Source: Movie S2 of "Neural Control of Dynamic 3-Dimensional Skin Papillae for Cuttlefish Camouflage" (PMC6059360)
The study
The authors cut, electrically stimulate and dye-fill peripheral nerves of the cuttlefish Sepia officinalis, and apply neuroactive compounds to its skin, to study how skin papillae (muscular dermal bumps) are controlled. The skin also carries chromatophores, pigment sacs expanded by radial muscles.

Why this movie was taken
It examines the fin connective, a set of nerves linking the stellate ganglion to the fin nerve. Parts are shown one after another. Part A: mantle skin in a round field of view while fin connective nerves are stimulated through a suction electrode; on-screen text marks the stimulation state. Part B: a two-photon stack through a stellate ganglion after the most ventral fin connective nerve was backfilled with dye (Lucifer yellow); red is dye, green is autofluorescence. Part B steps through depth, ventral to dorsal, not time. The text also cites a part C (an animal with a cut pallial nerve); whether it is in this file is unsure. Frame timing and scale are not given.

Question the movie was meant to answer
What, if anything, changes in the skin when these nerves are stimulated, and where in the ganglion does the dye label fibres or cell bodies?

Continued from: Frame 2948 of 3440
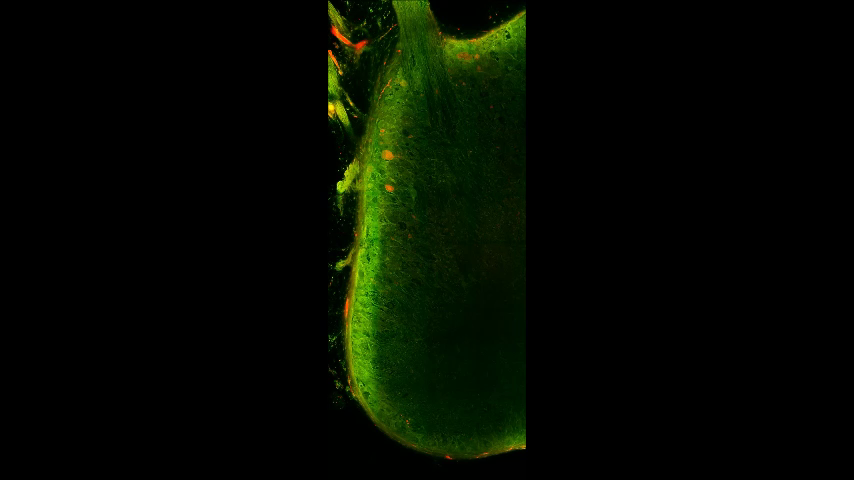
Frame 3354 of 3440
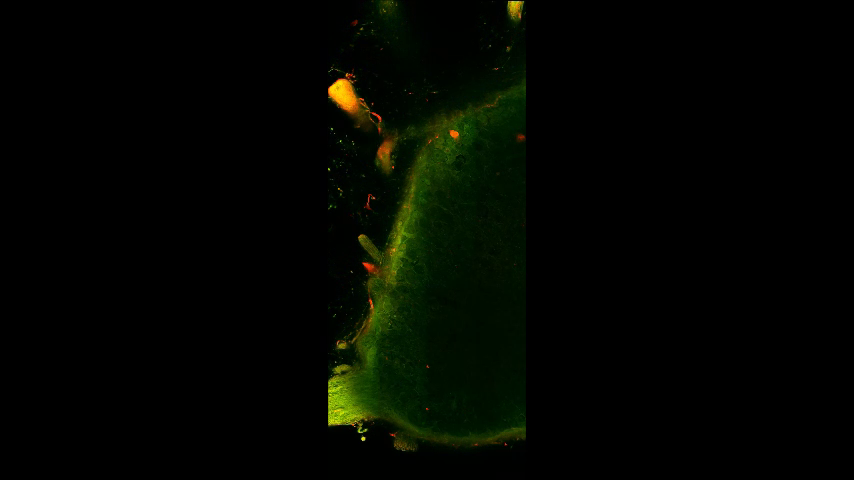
The ventral fin connective's neurons become very sparse in the most dorsal sections, suggesting that this motor pool lies mainly in the ventral and middle ganglion. The pair of filled somata in the rind ends quickly, followed by only occasional small, faint profiles while the rind is still bright. Later, two compact dyed bodies appear near the end where the striated bundle leaves, one in the rind and one farther inside. They persist through neighbouring sections, so they are probably somata, but neither shows a traceable axon. Fading autofluorescence could hide weakly filled cells deeper down.

The striated bundle stays almost dye-free as it separates from the ganglion, further supporting a different nerve. Another nerve-like root, also largely undyed, emerges at the opposite end; whether it is part of the large nerve seen earlier is unclear. The strongest dye in many of these sections is a streak along the outer sheath of the flank, which breaks up with depth and leaves a small stub at the margin. It follows the surface without visibly entering the rind, so it may be dye held in sheath or a vessel, or a filled rootlet. Curled dyed strands outside the ganglion and a stump bright in both channels are equally ambiguous, so none of these is evidence for passing axons.

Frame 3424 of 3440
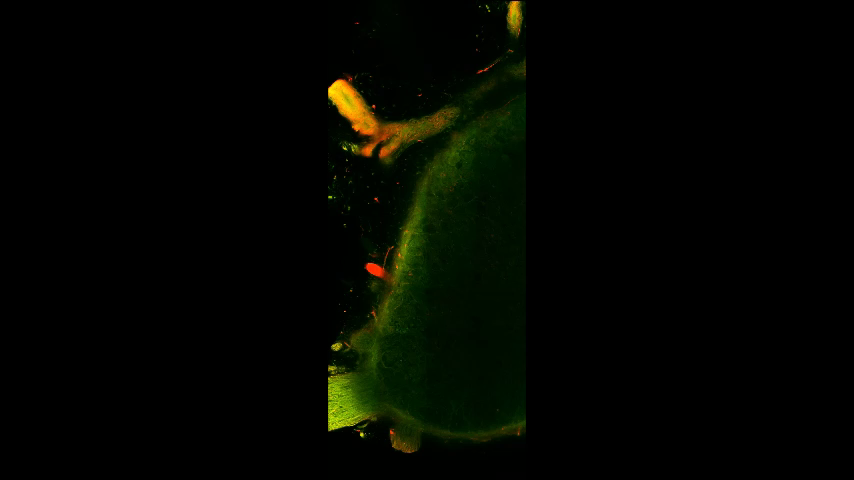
The filled motor pool has now run out in this part of the ganglion. The two compact dyed bodies last seen fade within a few sections, as somata of limited depth would, and no other convincing filled soma appears in the rind. Autofluorescence in the deep core is dim, so weakly filled cells there could still be missed.

The stump bright in both channels proves to be part of a branched, fibrous-textured structure that skirts the ganglion surface. It is probably a small nerve or a vessel with its sheath, rather than an isolated fragment. The curled dyed strands lay along it, which favours sheath or vessel over torn fibres. It does not visibly enter the core, and its mixed signal cannot separate dye from autofluorescence.

A blunt, strongly dyed stub on the flank enlarges and touches the margin, with a fine forked strand beside it. It may be a filled rootlet, but no axon links it to a soma. Local motor neurons remain the best-supported source; passing axons are not excluded.

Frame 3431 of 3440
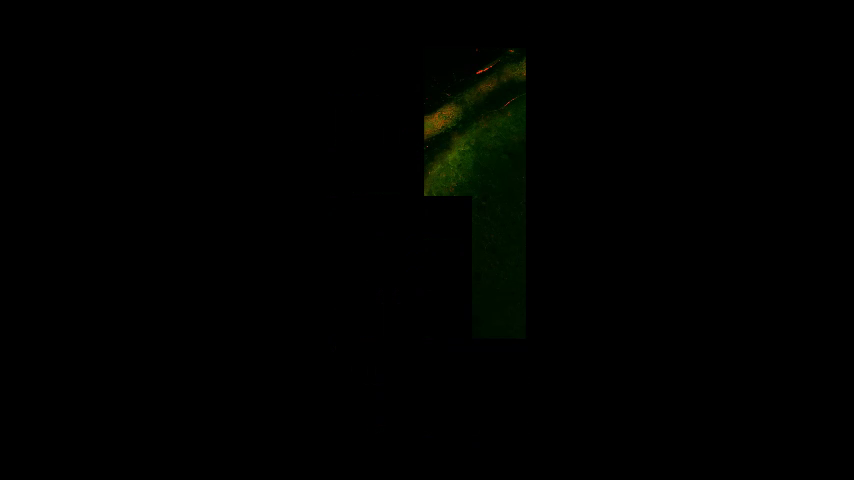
The ganglion adds no new evidence about its motor neurons here, because image tiles run out at the dorsal end of the stack. The blunt dyed stub, the striated nerve and most of the flank rind vanish along straight edges within a section, so their loss is not anatomical, and whether the stub was a filled rootlet stays unresolved.

In the tissue still imaged, neither the remaining rind nor the dim core holds a convincing filled soma. The fibrous structure still runs alongside the ganglion across a dark gap without entering it, which again favours a surface nerve or vessel. Fine dyed strands lie near the ganglion margin and beside that structure, but none leads to a cell body.

Taken together, the filled somata in the ventral and middle rind support local neurons projecting into the fin connective. They are plausible drivers of the contraction and papilla lifting, though the fill does not identify their target muscles, and passing axons remain possible.

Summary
Cuttlefish skin display relies on two muscle systems: radial muscles expand chromatophores, while dermal muscles lift papillae. Before stimulation (frames 211–379), the central chromatophores slowly expanded on their own as the skin stretched slightly. Driving nerve a (by frame 407) rapidly contracted the central skin to roughly half its area and probably raised papillae, while central chromatophores became smaller and more crowded. The bumps flattened within about 30 frames from about frame 690, as the skin began a much slower return. Central chromatophores had partly re-expanded by frame 967. Nerve b (movement from about 1045–1051) also folded the skin and probably lifted an oval papilla, which spread back as the captioned period ended (about 1351).

In the dye-filled ganglion (from frame 1485, ventral to dorsal), many filled somata form a marginal column (1723–1730). A dyed root fans inward (2136), filled cells continue in modest numbers in the rind (to 2542) and become sparse dorsally (2948–3354). The fin connective therefore probably carries axons of local ganglion neurons that can drive muscle.

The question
The movie answers this partly. Stimulating either nerve coincides with skin contraction and probable papilla lifting, without widespread chromatophore expansion (frame 407 for nerve a; 1057–1351 for nerve b). In a companion movie of the study, captioned as stellar nerve stimulation, chromatophores darken fast and widely, so such a response would have been easy to see. The top view leaves papilla height uncertain, captions mark the current only roughly, and one trial per nerve without a visible control limits causal inference. The dye result is clearer: many filled somata lie in the ventral and middle rind (1723, 1730, 2542), and filled fibres enter through a root and fan into the core (2136). Which muscles these neurons drive is not shown. Fine dyed strands at the edge of the large nerve (about 1747–1837) keep passing axons possible, as is dye coupling. The file ends with the stack; no cut-nerve animal appears.

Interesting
In both trials the bumps relaxed quickly while the folds and skin displacement recovered slowly, yet both began to let go together (frames 673–813 and 1351–1417). Papillae may have separate, faster-releasing dermal muscles. Confidence is moderate for the difference in speed and low for any tension outlasting the stimulus, because nerve a's caption vanished about 100 frames before the release and may not mark current offset. Recording force and side-view height with a logged stimulus would test this.

Central chromatophores expanded slowly before stimulation and again after nerve a (frames 211–379 and 813–967). Dark cover rose more than skin stretch alone would give, so this could be spontaneous radial-muscle activity or residual motor tone. Confidence in the drift is fairly high, but low in its cause. Blocking nerve conduction with tetrodotoxin while tracking sac area and spacing would separate these.

Filled somata concentrate in the ventral and middle rind (frames 1723–2948), suggesting that motor pools are grouped by target nerve. Confidence is moderate, since only part of the ganglion is imaged and filling may fade with depth. Filling neighbouring connectives with different dyes in a cleared ganglion would test it.

